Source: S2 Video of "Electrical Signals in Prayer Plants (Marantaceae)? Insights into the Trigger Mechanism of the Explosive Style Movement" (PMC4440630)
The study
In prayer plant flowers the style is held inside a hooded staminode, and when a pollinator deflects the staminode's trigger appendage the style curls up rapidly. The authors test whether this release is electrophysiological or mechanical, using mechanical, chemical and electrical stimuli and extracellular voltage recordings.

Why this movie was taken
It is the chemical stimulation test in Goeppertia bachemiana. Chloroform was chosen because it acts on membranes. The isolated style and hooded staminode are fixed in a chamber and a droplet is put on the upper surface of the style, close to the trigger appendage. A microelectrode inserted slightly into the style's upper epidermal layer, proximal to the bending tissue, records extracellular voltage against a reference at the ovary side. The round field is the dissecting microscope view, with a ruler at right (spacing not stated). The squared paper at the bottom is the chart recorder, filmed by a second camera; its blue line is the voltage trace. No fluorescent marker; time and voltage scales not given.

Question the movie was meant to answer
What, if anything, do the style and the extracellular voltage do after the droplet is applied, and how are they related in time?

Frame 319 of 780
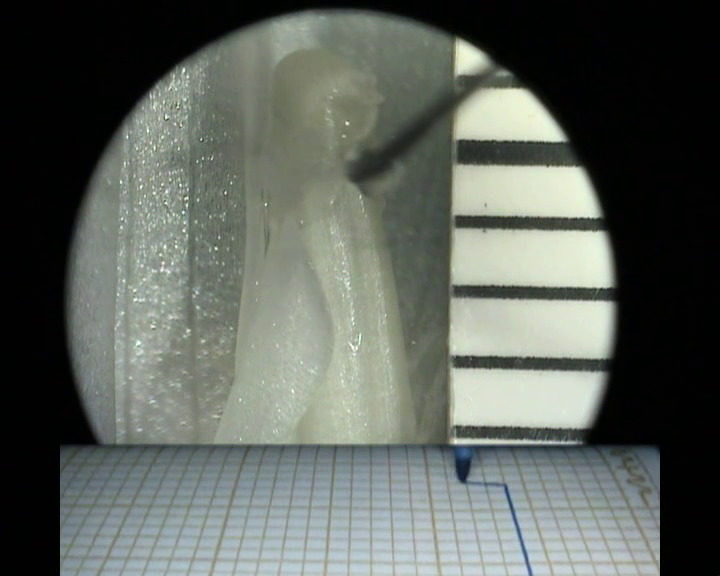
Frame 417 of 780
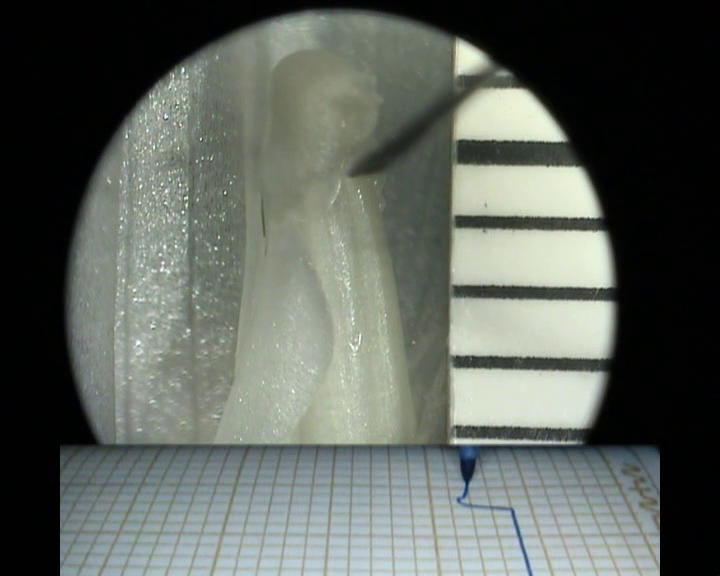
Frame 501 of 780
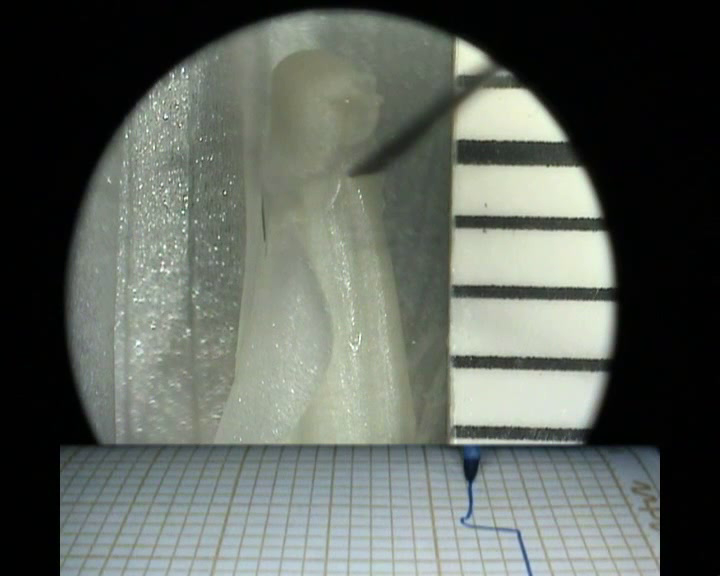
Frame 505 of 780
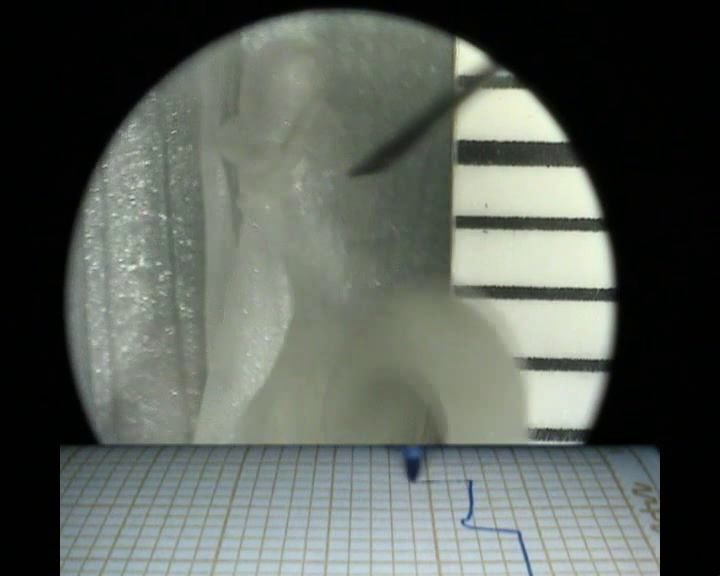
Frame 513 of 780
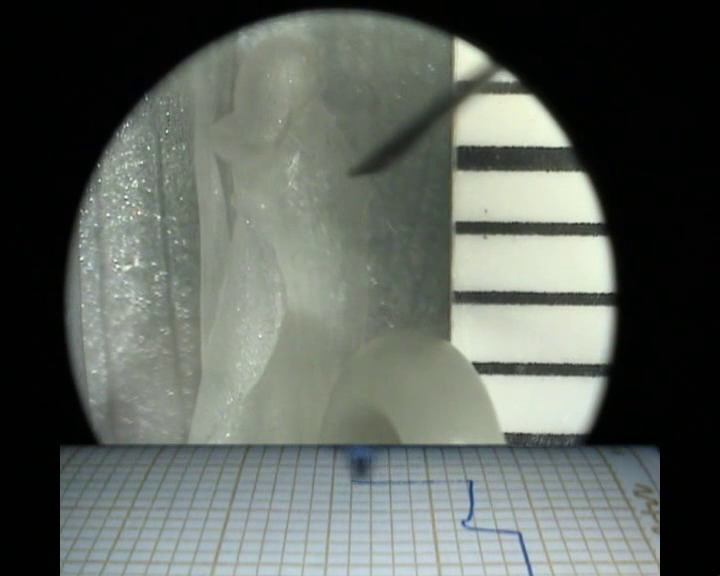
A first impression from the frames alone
Release is long delayed after chloroform, then all-or-none, with no visible preceding creep. The frames show about 200 frames between onset of the first deflection and firing. The shaft keeps its outline up to 501 and is a doubled arch by 505. No droplet addition, applicator movement or chart ramp is seen just before release. This suggests a hidden variable, such as turgor or wall stiffness of the holding tissue or friction at the hood, drifting slowly to an instability threshold. That is inference. A spontaneous or vibration-triggered release is also possible in a single trial.

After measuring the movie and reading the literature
Style waits unmoving while its holder creeps
In one prayer plant flower, a chloroform drop was followed by about 200 video frames in which the style stayed still and then snapped, a delay the authors already report, while the thin blade beside it, probably part of the organ that holds it, crept by about a hundredth of a millimetre.

A prayer plant style is a spring held under a hood, and this movie asks whether chloroform fires it through the membrane or by undoing the latch. The first reader saw a long wait, an abrupt release and no creep, and guessed at a slow hidden variable in the holding tissue. Everything below rests on one flower and one release; the controls that would settle cause (water, undisturbed flowers, repeats) are not in these movies.

The wait is seen. The droplet collapses at 291-295, the pen jumps from 303, and the style fires at 503 with the pen following by 505. The shaft does not creep: 0 of 10 shaft tiles moved more than 0.2 px sideways, with a method that recovers injected 0.1-1 px shifts. No jolt is visible. The pen is flat for the last frames, after a slow decay of the pre-peak.

The claim of no creep fails for the blade beside the style, which I take from Figs 2C and 4B to be part of the hooded staminode. Still for 230 frames, it began moving within two frames of wetting, went 1.4 px towards the style and then returned by half. The outward and return movements appear in 12 of 12 blade tiles, two of them noisy, and the return quickened in 11 of 12. Some results count against a simple reading: the blade's far edge does not go out and back, one of three margin bands was unusable before the droplet, 5 of 10 background tiles step at wetting, and the blade is moving back, not onward, at firing.

So a slow change did accompany the wait, and it is in the neighbouring blade and not the style. That it sets the moment of release is untested. A film pulling on a thin blade and then evaporating would do the same without consequence. Turgor or wall softening is unmeasured, and narcotised flowers still hold their styles. Ingress under the hood is inferred: in S3 small local drops neither moved nor released a Donax style, and dye under the hood preceded release by 3-9 frames, but a needle was touching it.

The source paper already has the main point: a 1-10 s lag citing this movie, in 13 of 37 Goeppertia trials, plotted in Fig 5C and explained by separation at the contact point. The follow-up on the same species concerns the elastic movement after release. What is left is a measured, unreported creep in one flower, to be tested by tracking many delayed and immediate releases.

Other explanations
1) Creep is a harmless side effect: film pulls on a thin blade and relaxes as it evaporates; release by hidden ingress. FOR: onset at wetting, partial recovery, slit clears. AGAINST: nothing excludes it. 0.5 as the account of the creep, and compatible with the best explanation of release. 2) Optical shift through a liquid film. FOR: 5 of 10 background tiles also step at wetting; the left blade edge does not go out and back. AGAINST: late return seen in 12 of 12 blade tiles, 0 of 10 shaft tiles and 1 of 10 background tiles; two lobe-margin bands agree. 0.15 for the late return, higher for part of the first step. 3) Turgor or wall softening of the holder (the first reader's idea). FOR: chloroform acts on membranes; slow course. AGAINST: not measured; steam-narcotised flowers still hold their styles. 0.15. 4) Electrical trigger. AGAINST: about 200 frames between pre-peak and release, pen flat at firing, confined drops and electric impulses never released. 0.03. 5) Spontaneous or vibration release. AGAINST: rod and ruler still. No undisturbed control; one event. 0.07.

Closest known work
PMC4440630 (source, opened): same movie, same delay, all-or-none release, ingress explanation. Left as new: the measured stillness of the shaft and the creep of the blade, in one flower. PMC6309734 (opened in passages), nearest other paper: G. bachemiana style as a pre-stressed organ, movement 0.03-0.2 s, shorter than its estimated 1.6 s poroelastic time, so elastic energy is needed; it treats the movement after release, not latency or the holder. PMC9922547 (abstract only): viscoelastic shells snap after a delay; generic physics. PMC10283940 (opening text only): chloroform drops make Mimosa droop almost at once.

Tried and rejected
Pen tracking by darkness failed; replaced by blue-channel tracking. Whole-hood registration is corrupted by droplet glints and was not used. A frame-difference rise at 501 suggested a jolt; the 501-499 map is blank and rod and ruler still, so it was rejected. The doubled arch at 503-505 is blending of fast motion. Rigid motion of the whole staminode was considered and rejected, since its left edge does not follow. S4 is no latency control: a glass rod is present throughout.

